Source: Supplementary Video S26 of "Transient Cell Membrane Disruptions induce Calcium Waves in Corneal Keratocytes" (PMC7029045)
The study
The authors use a multiphoton laser (820 nm, single full-power pulse) to make a small, transient plasma membrane disruption in one cultured human or mouse corneal stromal cell, and record calcium in that cell and its neighbours under different media and drugs.

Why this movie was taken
It belongs to the mouse drug series (Videos S21-S26). The full legend was not available; from the order of the matching human series, the treatment is most likely DMEM + apyrase (10 units/ml, 30 min), an enzyme that breaks down extracellular ATP. Cells are primary mouse corneal stromal cells (C57BL/6, passage 3-6) loaded with Cal-520-AM (green, brighter when calcium rises). The red circle marks the laser target, a region 9 µm across. Single panel, 20x objective, 50 scans at 1 scan per second, about 50 s. No clock or scale bar is printed; the frame of the laser pulse is not stated.

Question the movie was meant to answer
With extracellular ATP being broken down, does calcium signal change in the targeted cell or other cells after the pulse, and if so where, when and for how long?

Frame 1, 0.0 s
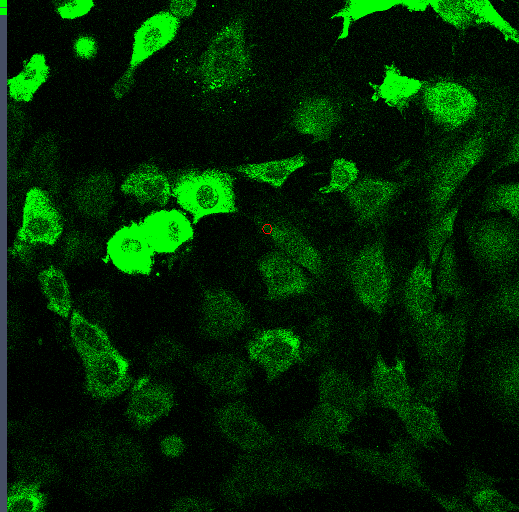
These primary mouse corneal stromal cells normally keep cytosolic calcium near 100 nM, against millimolar levels outside, using pumps in the plasma membrane and ER. A membrane tear should let calcium flood down that gradient, and ER release can add to it; the rise also helps trigger resealing. In many cell types a wounded cell also spills ATP, which opens neighbours' P2X channels or drives IP3-mediated store release through P2Y receptors, while gap junctions offer a direct route between touching cells. Apyrase, the probable treatment here, should weaken the ATP route and leave entry through the tear intact, so the test is whether the response stays within the wounded cell.

The culture looks to be at rest, with no sign yet of a wound response. The target lies at the tapered end of a dim, elongated cell that abuts another dim cell, and both have low Cal-520 signal, leaving room to report a rise. Most spread cells are similarly dim. A few compact or rounded cells, including a cluster near the target, are already very bright; they may hold high calcium through stress, or simply more dye, since Cal-520 is not ratiometric. Where they saturate, further rises would be hidden.

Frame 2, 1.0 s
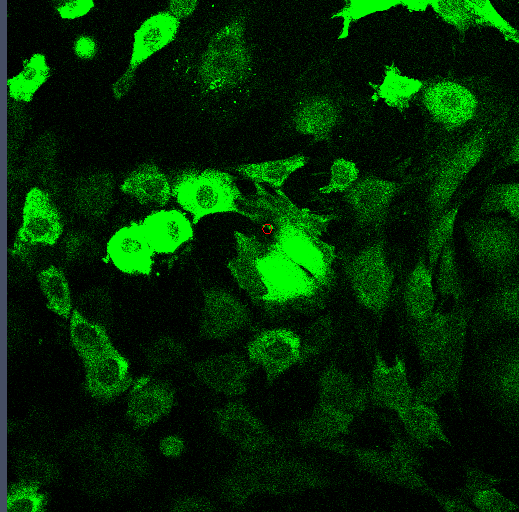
The wound has opened and calcium has surged within one scan, so the pulse fell between these frames. The targeted cell and its abutting partner both go from dim to saturated Cal-520 signal, while more distant cells look unchanged. Influx through the tear, perhaps amplified by ER release, would explain the targeted cell's rise. If the partner is a separate cell, calcium or IP3 may have crossed gap junctions, or ATP may have acted across the narrow gap before apyrase destroyed it. Their signals merge beyond one end of the dark cleft, so a shared cytoplasm or damage to both cells is also possible.

Thin lamellae that were nearly invisible now light up and reach the bright cluster, so the target lies within a spread lamella rather than at the cell's tapered end, as I first wrote. The wound site itself stays dark with bright specks at its rim, probably from local dye loss or bleaching and damaged material.

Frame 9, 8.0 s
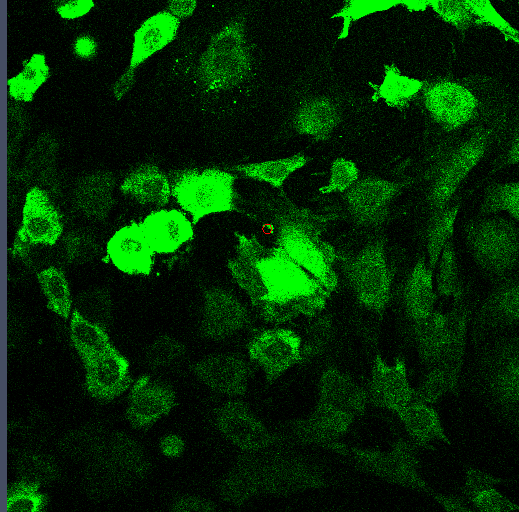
Calcium has now spread through the rest of the wounded pair and probably into one touching neighbour. Between about 2 and 4 s the pair's thin margin on the side away from the wound lights up, as expected if calcium diffuses, or store release travels, from the cell bodies into the lamellae. The bright cluster cell that meets the wounded lamella then responds. Its cytoplasm was already largely saturated, but its dark nucleus begins to fill at about 4 s, clearly so by 5 s, and is nearly saturated by 8 s. This delayed rise at a contact fits calcium or IP3 passing through gap junctions, though ATP that escaped apyrase is possible. Cells farther away show no clear rise.

The lamella beside the wound and the nearer cell body are dimming, while the partner stays saturated. Calcium clearance after resealing could explain this, but so could dye leaking through an open tear or lamellar thinning. Cal-520 alone cannot show that the membrane has sealed.

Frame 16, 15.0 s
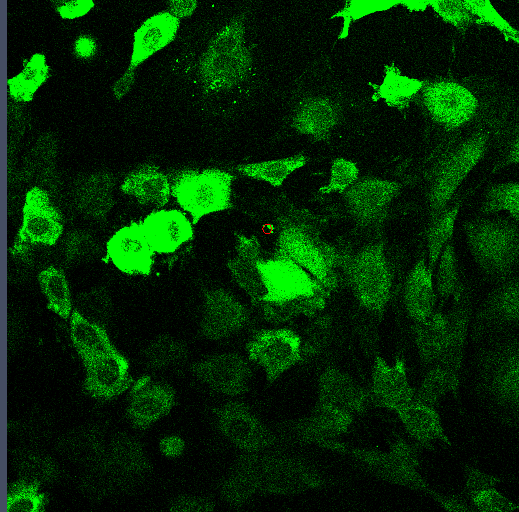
The wounded pair's calcium response has passed its peak and is now decaying, while weak rises begin in neighbours that lie against it. The nearer cell body drops gradually from near saturation to a moderate Cal-520 signal, and the lamellae of the pair dim too. A smooth fall over several seconds fits pumps and Na+/Ca2+ exchange clearing calcium once entry slows, probably as the tear reseals, but dye leakage remains possible.

The partner's body is still saturated, with a sharp step in signal where it meets the dimming cell. Free calcium and dye would be expected to even out across a shared cytoplasm in this time, so this favours two separate cells, although saturation could hide a fall in the partner. The bright cluster cell's nucleus peaks near 10 s and is starting to reappear as a darker, speckled area, so its delayed rise looks brief. Its wound-facing corner has begun to draw back, perhaps by calcium-activated contraction.

The spread cell beside the pair, on the side away from the target, is brightening at the end that meets the pair, by about a third at 15 s. A small spread cell beyond the wounded lamella rises only about 10%. Entry that starts at a contact suggests junctional transfer, though residual ATP is possible. Cells farther away only share a slow field-wide creep of about 5%, so the response is still local, as expected if apyrase limits ATP signalling.

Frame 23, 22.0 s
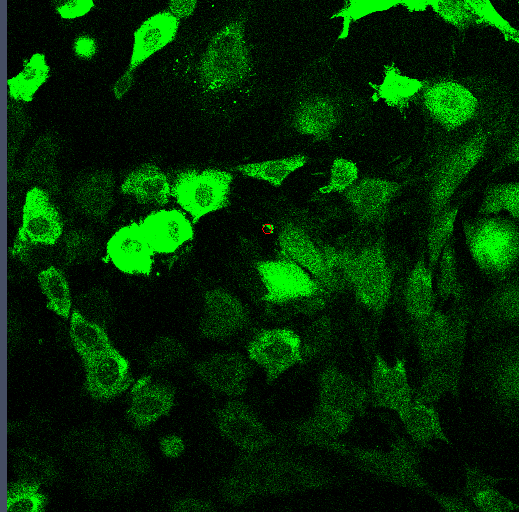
A distant cell has now fired its own calcium transient. Lying roughly 200 µm from the wound, judging by the 9 µm target, it brightens slightly from about 18 s, then surges within one scan to near saturation over its centre by 22 s. A slow climb before a steep rise resembles the pacemaker phase known for IP3-driven store release, where calcium recruits more channels once past threshold. The elongated cells just on its wound-facing side stay flat, which argues against a wave relayed cell to cell. It could be spontaneous activity, or a sensitive cell responding to ATP that escaped apyrase; one cell cannot decide this, but it qualifies my statement that the response stays local.

Nearer the wound, the spread cell beside the pair keeps brightening from its contact inward. The pair-facing end is now nearly twice its early signal while the body is up only about 10%, so calcium, IP3 or a signal that releases calcium seems to enter at that contact and move slowly.

In the wounded pair recovery continues. The lamellae toward the wound fade almost to background, and the partner's body finally drops below saturation at its edges, lagging the nearer cell. The cluster cell's nucleus is dark again, though slightly brighter than at the start, and its wound-facing corner keeps withdrawing.

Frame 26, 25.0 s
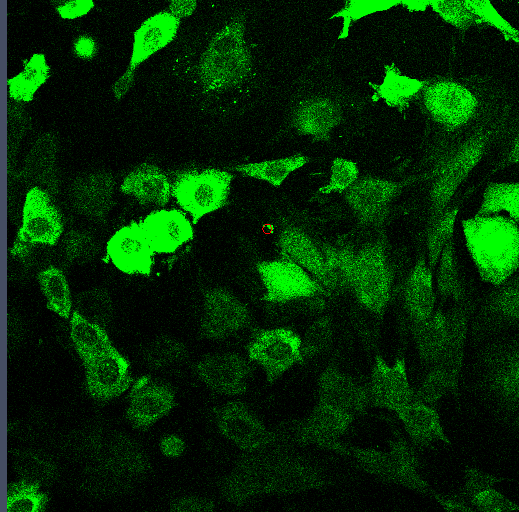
The distant cell's calcium transient has become cell-wide, and the cell abutting it is now responding too. In the first cell, Cal-520 signal builds for another 1–2 s, from a bright centre to saturation over most of the body, with its angular margins filled in. Store release spreading through the cytoplasm would produce this, although the thick centre would reach saturation first even if calcium rose everywhere at once.

The neighbour across the thin dark cleft begins to climb at about 22–23 s and brightens steeply at 24 and 25 s, reaching half its rise about 2 s after the first cell did. That short lag suggests local relay, perhaps IP3 or calcium through gap junctions at contacts not resolved here. A short-range ATP signal, or independent responses to one stimulus, remain possible.

The elongated cells on the wound-facing side stay flat, so this still looks like a separate focus rather than an arriving wave. In the wounded pair the partner's body is still slow to recover, and the spread cell beside it continues its gradual rise from the contact end.

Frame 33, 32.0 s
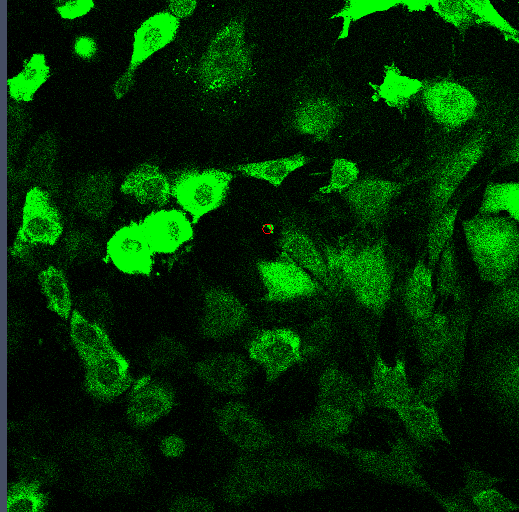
The distant cell is now clearing its calcium. Its saturated Cal-520 area shrinks from about 25 s and is almost gone by 32 s, leaving the whole body moderately bright. Its signal stays above half its peak for only about 10 s, with no laser hit there, which fits a burst of store release ended by channel inactivation, with SERCA and plasma membrane pumps then restoring low calcium. The margins leave saturation before the centre, probably because the centre is thicker. The abutting cell peaks near 27 s and remains high, so its response outlasts the first cell's peak, consistent with its later start.

The wounded pair keeps recovering: the partner's body falls further below saturation, as expected if entry has slowed, though dye loss still cannot be excluded. The spread cell beside the pair has carried its slow rise across its body and is still climbing, to more than double at the pair-facing end and about 1.4-fold in the middle. The contact end leads and the far side lags by several seconds with a smaller rise, which fits a messenger entering through junctions with the pair better than ATP washing over the whole cell. The rise fades out before the elongated cells toward the distant focus, so the two responses remain unconnected.

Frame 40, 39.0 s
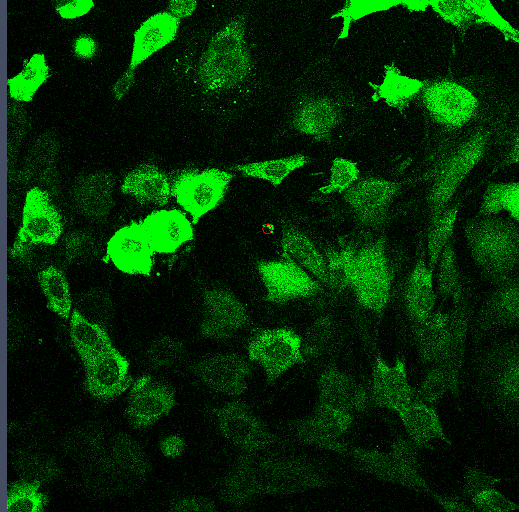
The distant cell has almost finished clearing its calcium, and the cell abutting it is following. The first falls smoothly from moderate to dim Cal-520 signal, fastest up to about 36 s and slower after, as expected when pumps work against a shrinking excess. With no wound there to leak dye, this is probably real calcium removal. The abutting cell drops below saturation over much of its visible body, still lagging, which keeps relay from the first cell plausible without proving it.

That unwounded cell gives a rough reference: it largely cleared in under 20 s from its peak. The wounded pair's partner falls only slowly and remains well above its starting level nearly 40 s after the pulse, so calcium may still be entering it, or its pumps may be overloaded or damaged. The spread cell beside the pair rises a little further and levels off at about 36–39 s, still highest at the end that meets the pair. A slow climb to a plateau suggests continued entry or junctional supply rather than a single release burst. No further cell is clearly recruited.

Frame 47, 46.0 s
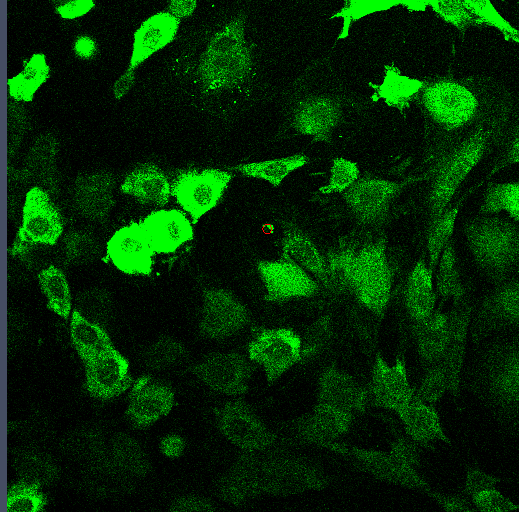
The culture has settled into a slow recovery phase, with no new calcium transient and no second wave. The distant cell is back close to its starting Cal-520 signal, allowing for the slow brightening of the whole field. The cell abutting it loses about a third of its remaining excess but is still raised, so its clearance lags.

In the wounded pair, the nearer body stays dim while its partner remains clearly elevated about 45 s after the pulse, with little further decline. This near-plateau suggests calcium entry roughly balanced by extrusion, through an incompletely sealed membrane, store-operated channels or junctions; impaired pumps could also contribute. The nearer cell's low signal could mean recovery or lost dye. The body of the spread cell beside the pair holds its raised level, while its pair-facing end starts to dim slightly, perhaps as supply from the pair weakens.

Overall, strong early responses stayed near the wound, with one separate later focus. In cultured astrocytes, apyrase left the sustained, gap-junction-dependent rises near a stimulated cell intact and cut the area of brief distant ones to 18% (PMC5640625). The lasting rises beside this wound fit a junctional route, but this movie alone cannot show what apyrase did.

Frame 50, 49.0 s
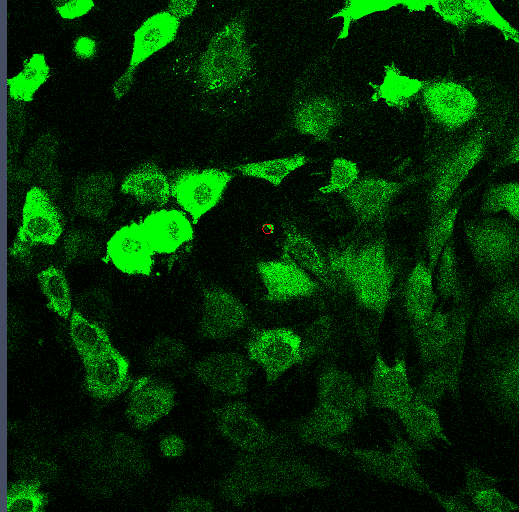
The culture shows no new calcium event in these last 3 s, so the recording ends with recovery incomplete. The partner in the wounded pair keeps a clearly raised Cal-520 signal almost 50 s after the pulse, with no decline beyond scan noise, which supports a near-balance between calcium entry or junctional supply and extrusion. The nearer cell stays dim, with its nucleus no brighter than at the start but a granular cytoplasm around it that still is. It has therefore kept some dye, so its fall is probably at least partly real calcium clearance. The low nuclear signal also allows some loss of free dye, and the granules may be dye or calcium held in organelles.

The spread cell beside the pair is perhaps slightly dimmer at the end, but the difference is too small to call a recovery. The cell abutting the distant cell is still clearing and has come close to its starting signal, where the distant cell already rests. Neither fires again, so that focus produced a single transient here rather than a repeating oscillation. Whether the partner eventually returns to baseline lies beyond this recording.

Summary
These stromal cells hold cytosolic calcium low with pumps, so a membrane tear lets calcium rush in, and store release may amplify it. At 0 s the culture was at rest. By 1 s the targeted cell and its abutting partner had saturated Cal-520 signal. Calcium reached their thin lamellae by 2–4 s, and the touching bright cluster cell showed a nuclear rise from about 4–5 s that peaked near 10 s and had mostly reversed by 22 s. The nearer body of the pair faded from about 4 s, probably through clearance plus some dye loss, while the partner was still about double its starting signal at 49 s. The spread cell beside the pair rose slowly, starting at the end that meets the pair at about 9–14 s, crossing the body over the next 15 s or so and levelling off at about 36–39 s. Separately, a cell about 200 µm away brightened from 18 s, surged by 22 s, and had largely cleared by 39 s; the cell abutting it followed about 2 s after that surge and was nearly clear by 49 s. Most other cells showed only a slow field-wide creep of about 15%. Pumps and Na+/Ca2+ exchange would explain the declines, and contact-dependent transfer of calcium or IP3 would explain the local spread, but neither was measured.

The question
Yes, calcium signal changes in the targeted cell and in a few others. The targeted cell and partner respond within one scan (0 to 1 s). The cluster cell (from 4–5 s) and the adjacent spread cell (from about 9–14 s at its contact end) follow near the wound, with a weak rise of about 10% in one small cell nearby from about 6 s. The distant cell and its neighbour respond at 22–25 s without a visible connecting wave. Duration ranges from under 20 s in the cluster and distant cells to beyond 49 s in the partner and spread cell.

The movie answers where and when fairly clearly. It answers how long only partly, because saturation hides peaks, dye may leak, and recording stops before full recovery. It cannot show apyrase's effect, since the treatment is inferred. The untreated mouse recording in DMEM (Video S21) looks similar in kind: two cells saturate at once, touching cells follow within about 15 s, and one separated cell about 120 µm away fires at about 9–11 s and clears by about 25 s. One recording each way cannot show a reduced spread.

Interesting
1. The cluster cell withdraws its wound-facing corner steadily, by roughly 15 µm between about 5 and 49 s, after its calcium rise begins. Calcium-activated actomyosin contraction could do this, though loss of tension from the damaged lamella it touched, or fading signal in a thin edge, could also contribute. Confidence in the movement is fairly high, in the cause low. A membrane marker, with and without blebbistatin or BAPTA, would test it.

2. The spread cell's rise begins at its contact with the pair, about 5 s ahead of its far side, and shrinks with distance from more than 2-fold to about 1.1-fold. It then holds, as the partner does, whereas the distant cell fires and clears. In astrocytes, sustained rises near a stimulated cell needed gap junctions and were kept up by both calcium influx and IP3-driven release, while brief distant ones came from release alone and were strongly reduced by apyrase (PMC5640625). The same split here is a guess. Gap-junction block, removing external calcium, or emptying stores with thapsigargin would test it, with a ratiometric dye and an impermeant dye to check sealing.

3. The distant pair fires in sequence while the elongated cells toward the wound stay flat. This could be spontaneous activity or a sensitive cell detecting residual ATP, with relay to its neighbour. The isolated responder in Video S21 makes a wound-released diffusible signal worth considering. Confidence in the sequence is high, in any link to the wound low. Unwounded recordings, P2 receptor antagonists and gap-junction blockers would test it.

